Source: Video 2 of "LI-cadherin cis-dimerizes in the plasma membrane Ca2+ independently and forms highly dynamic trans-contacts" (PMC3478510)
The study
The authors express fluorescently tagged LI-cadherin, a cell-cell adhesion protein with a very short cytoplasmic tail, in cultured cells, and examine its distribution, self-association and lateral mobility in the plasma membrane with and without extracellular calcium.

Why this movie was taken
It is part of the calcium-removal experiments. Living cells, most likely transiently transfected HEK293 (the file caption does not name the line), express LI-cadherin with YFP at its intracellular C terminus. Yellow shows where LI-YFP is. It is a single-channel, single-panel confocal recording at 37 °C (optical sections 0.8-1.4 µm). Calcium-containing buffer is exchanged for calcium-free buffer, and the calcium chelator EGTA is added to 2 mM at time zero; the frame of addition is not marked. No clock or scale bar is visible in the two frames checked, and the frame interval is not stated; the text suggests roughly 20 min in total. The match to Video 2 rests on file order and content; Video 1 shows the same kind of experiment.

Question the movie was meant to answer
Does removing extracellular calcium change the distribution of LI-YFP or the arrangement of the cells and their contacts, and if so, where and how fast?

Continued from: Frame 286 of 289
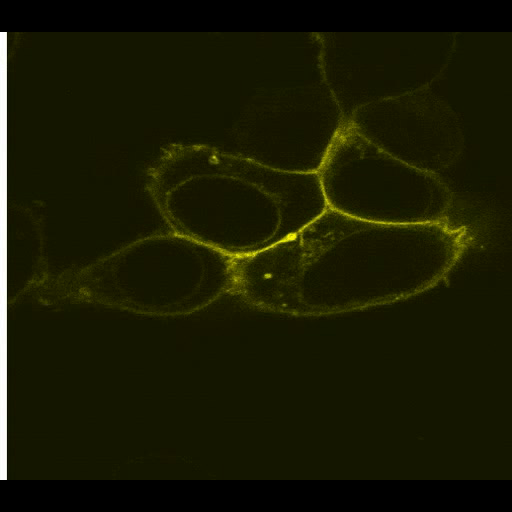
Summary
LI-cadherin joins these cells by binding across apposed membranes. In frames 1-99, LI-YFP is concentrated in thin contact lines with sharp three-cell corners, and in patches on the upper left cell's outer edge, with no measurable drift between them. From frame 100 it begins to even out. Contacts lose about a tenth of their LI-YFP by frame 120-129 and about a fifth by frame 190, then level off. Meanwhile free outlines gain about a fifth on average and the patches blur into a continuous line. The bright zone between the upper left and lower left cells retreats from its outer end. The short contact between the lower cells widens steadily from about frame 120 and becomes a hazy mesh. Outer edges fold from about frame 190: a zigzag ridge and spike on the lower right cell, and spikes on the upper left. The cells nevertheless stay together, with nuclei nearly in place. Internal puncta rearrange without steady accumulation.

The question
Largely answered. The distribution of LI-YFP does change: enrichment at contacts falls, free membrane gains signal and surface patches disperse, probably because calcium-dependent bonds release and freed cadherin spreads laterally. Bleaching would not brighten free membrane, nuclear rims do not brighten with it, and the total signal falls only a few percent. The paper's companion movie of the same kind of experiment shows the same order more strongly: a steady start, contacts falling to about half or 60% in most places, free membrane rising about 1.7- to 2.4-fold, patches vanishing, cells still touching. Cell arrangement barely changes: contact ends recede and one contact loosens, and a small dark-centred ring at one contact end may be a pocket, but no cells part. The file repeats each of 29 scans for about ten frames. If these span about 20 min evenly (about 40 s each), change starts near 7 min, is half done near 9 and mostly complete by 13. The unmarked EGTA addition, and no buffer-only control, prevent a firm delay or cause.

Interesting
First, a knob on the contact between the upper left and lower right cells gains about a quarter in LI-YFP (frames 140-170) and persists while the contact around it dims. It could be a cadherin cluster held by same-cell association, or merely a membrane fold. I am fairly sure of the gain and persistence, unsure of the cause. Photobleaching recovery on and beside it, with a membrane dye, would distinguish these.

Second, loosening is uneven: the short contact widens about threefold and becomes mesh-like (frames 120-286) while longer ones remain lines. Release may start at free ends, leaving folds or tethers. Confidence is moderate, since a tilted interface looks similar. Z-stacks, extracellular dye entry and calcium restoration would test it.

Third, patches on the upper left cell's outer edge lose about a third of their signal at the same moment as the contacts begin to dim (frames 100-129). They may be contact spots with the barely labelled neighbour, or surface clusters that also need calcium. I am sure of the timing, unsure which. Labelling the neighbour's membrane would tell. One patch leaves a body inside the cell that becomes a ring near frame 280, perhaps an endosome carrying LI-YFP; surface-label uptake and endocytosis inhibitors would show whether calcium loss drives uptake.

